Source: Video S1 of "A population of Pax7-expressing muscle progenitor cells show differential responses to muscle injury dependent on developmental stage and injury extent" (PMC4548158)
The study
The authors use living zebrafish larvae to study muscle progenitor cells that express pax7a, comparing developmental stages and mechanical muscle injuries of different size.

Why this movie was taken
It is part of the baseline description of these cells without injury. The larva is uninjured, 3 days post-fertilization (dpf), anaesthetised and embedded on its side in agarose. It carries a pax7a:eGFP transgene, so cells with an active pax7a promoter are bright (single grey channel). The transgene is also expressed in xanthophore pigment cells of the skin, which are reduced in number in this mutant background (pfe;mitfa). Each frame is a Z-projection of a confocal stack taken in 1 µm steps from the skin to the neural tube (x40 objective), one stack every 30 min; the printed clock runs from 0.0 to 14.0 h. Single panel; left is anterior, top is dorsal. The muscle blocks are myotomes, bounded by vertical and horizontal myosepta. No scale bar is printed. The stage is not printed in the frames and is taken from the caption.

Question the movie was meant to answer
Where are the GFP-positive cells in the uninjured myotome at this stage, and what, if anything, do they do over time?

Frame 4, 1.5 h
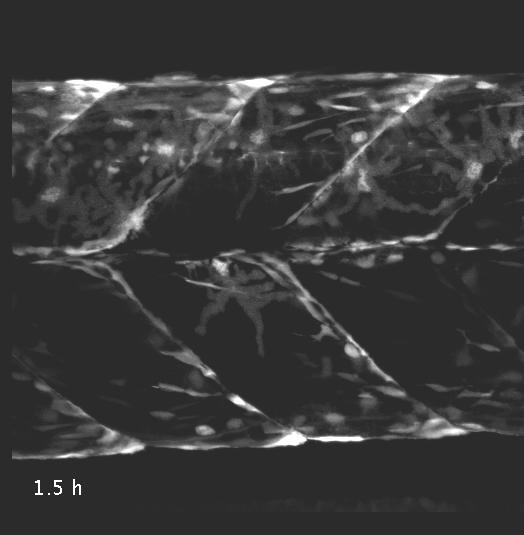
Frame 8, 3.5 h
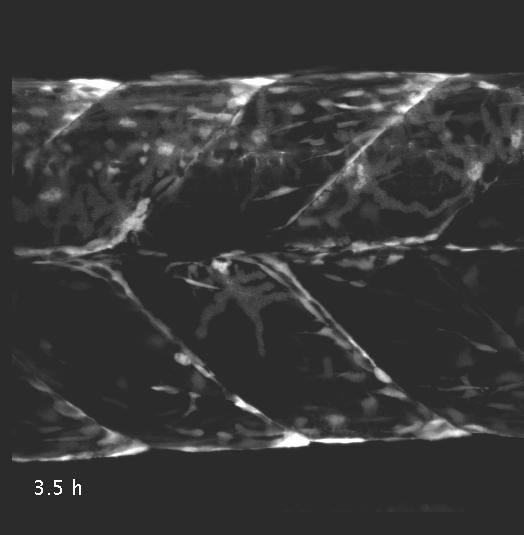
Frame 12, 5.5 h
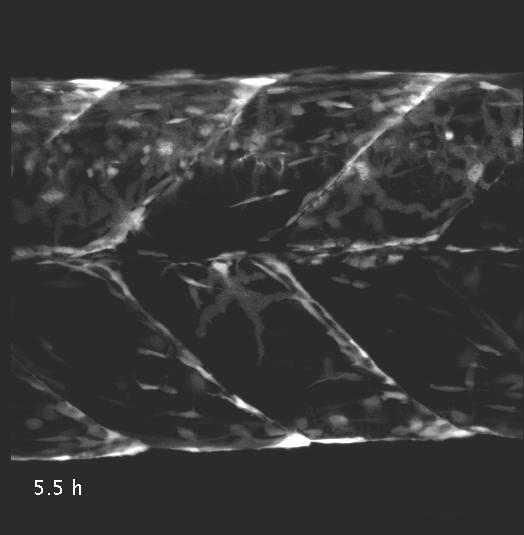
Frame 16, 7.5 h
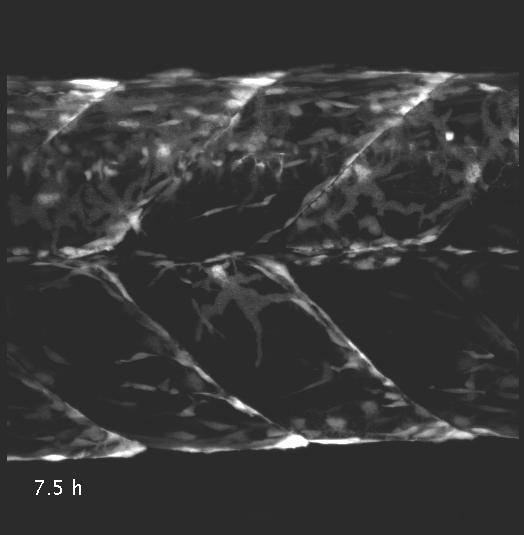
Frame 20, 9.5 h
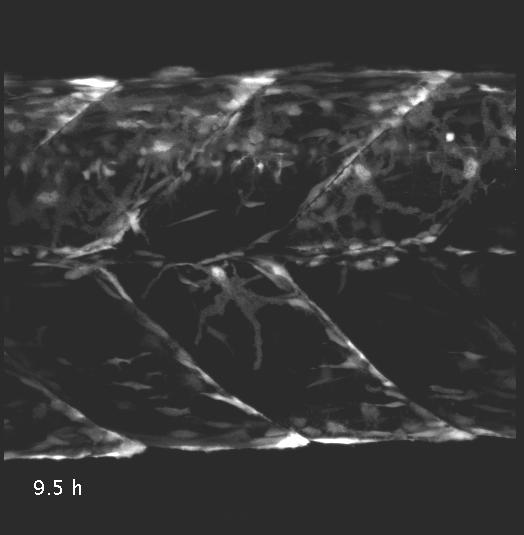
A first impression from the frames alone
Both daughters of one division lose their pax7a:eGFP signal in the same 30 min step. Seen: the pair born at about 1.0 h is still visible at 5.5 h and both cells are missing at 6.0 h, while neighbours and the nearby xanthophore persist. Established: fusion dilutes a cytoplasmic reporter into a large fibre, and eGFP is too stable to fade this fast from promoter shut-off alone. Inference: simultaneous loss about 5 h after birth suggests a shared event, such as both sisters fusing with the same fibre, fusing with each other and then a fibre, or dying together. A local shift out of depth would also remove both. If it is fusion, it would be homeostatic fibre addition by a newly born pair in uninjured muscle, with sister fates coupled.

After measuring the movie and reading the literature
Two sister muscle progenitors vanish together, possibly by fusion
In one uninjured zebrafish larva, two muscle progenitor cells born from a single division drifted back together and then both lost their glow within the same half hour; merging into muscle is the simplest explanation, but this film cannot show where their fluorescence went.

Larval fish muscle grows partly because progenitor cells fuse with fibres. A GFP-filled cell that fuses should vanish abruptly, its protein spread through a far larger fibre. The first reader saw two sisters vanish together in uninjured muscle at 3 dpf and offered this as one cause.

The disappearance is seen. One rounded cell divides by frame 3. Its daughters part, return, form one connected object at frames 10-11 and lie about 3 px apart at frame 12. Their signal is 6,081 at 5.5 h and zero at 6.0 h, and does not come back. Other isolated objects keep 81-124% of theirs (one 54%), drift is under 1 px and deep dorsal tissue is unchanged, so a general focus shift or faulty frame is unlikely.

The cause is untested. No depth data exist, and no fibre gains signal. That counts against fusion, but weakly, because the black level is clipped: dark muscle and empty water both read 43. No debris appears, although one sister has a bleb in its last frame, and the septum above shows no matching gain.

One comparison helps. In S4, one cell vanishes between frames 23 and 24 and in the same step a faint stripe about two grey levels high appears along the fibre direction through its position and stays. That is the expected mark of fusion, and one so weak could be lost under the main film's floor. It is one cell, in an injured larva, at the image edge.

Joint loss is not general. It is clean in 1 of 3 sister pairs that I could follow. A dim neighbouring pair outlives the first, draws together about 7 h after its division and fades gradually near the detection limit by frame 28; another shows no joint loss in the frames viewed. The detector found no joint sister loss in four other movies; its other hits were mostly edge or motion effects.

I favour fusion at about 55%, over hiding or leaving the imaged depth (22%) and death (17%). That timing is coupled between sisters rests on one pair chosen after viewing.

The source paper does not report the event: its panels begin at 6 h and its tracks omit the pair. The nearest paper, PMC4920144, shows GFP filling a fibre within 10 min and two cells fusing simultaneously with one fibre in wounds. PMC9399818 infers widespread fusion at 3-7 dpf without precursor death. What is left as new is one sister pair in uninjured muscle. The unclipped stacks, or a membrane marker with intervals of a few minutes, would decide it.

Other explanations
1. Both left the imaged depth or became hidden behind the bright horizontal septum, about 22%. For: the projection hides dim cells behind bright ones, septum cells lie about 15 px away, precursors do move medially (PMC5667637), no z-data. Against: both at once, at unchanged brightness, for 8 h, with no septum gain beyond noise and no general depth shift.
2. Death or engulfment of both, about 17%. For: bleb on the left cell at frame 12 and its mild fall; 30 min may miss fragments. Against: no rounding, debris or moving phagocyte at frames 13-16; no precursor death or disappearance reported in some thousands of marked cells and fibres (PMC9399818).
3. File, drift, focus or bleaching artefact, about 4%. Nearly all neighbours unchanged.
4. Reporter switch-off, about 2%. eGFP is too stable (established knowledge); no fading to zero beforehand.

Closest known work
Nearest: PMC4920144 (opened, passages and one long section): pax7a:GFP confocal time-lapse; GFP dilutes into the fibre at once on fusion, rows of cells disappear, and Fig 6B has two cells fusing simultaneously with one fibre. Differs: wounded muscle, pax7a/pax7b dual-labelled cells, sister relationship not stated in the passages read.
PMC5667637 (opened, passages): uninjured pax7a:GFP larvae at 3.5-4 dpf, 30 min steps; cells enter, divide, separate, and one forms a fibre with GFP diluted over hours. No joint sister loss in the passages read.
PMC9399818 (opened, passages): uninjured precursors fuse to most fast fibres at 3-7 dpf; immediate dilution on fusion is expected; no death or marked-cell disappearance seen. Long intervals.
PMC4548158: the source, opened. PMC3236736, PMC12755067 and PMC6185967: abstracts only.
Left as new: that the two are sisters, in uninjured muscle, 1 pair.

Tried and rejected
Compensating gain in the septum: none beyond noise. Gain in the fibre corridor: none, floor clipped. Vanish detector in all five movies: S5 hits are edge strips from drift correction, S2's hit is a cell that moved, S4 f9-10 a faint moving spot, S4 f27-28 a faint diffuse patch that dims, not a cell. Main f4-5 cell at (163,415): real loss (6,226 -> 589), but nearby streaks were there before, so no fibre fill. My earlier use of the dim pair as a persisting control holds only up to about f19; it later fades. First S4 strip used a wrong axis and was replaced. S4 signal conservation could not be tested. Pair B's box sum includes neighbours and is not used. Two searches on sister fate or sibling fusion gave nothing closer.

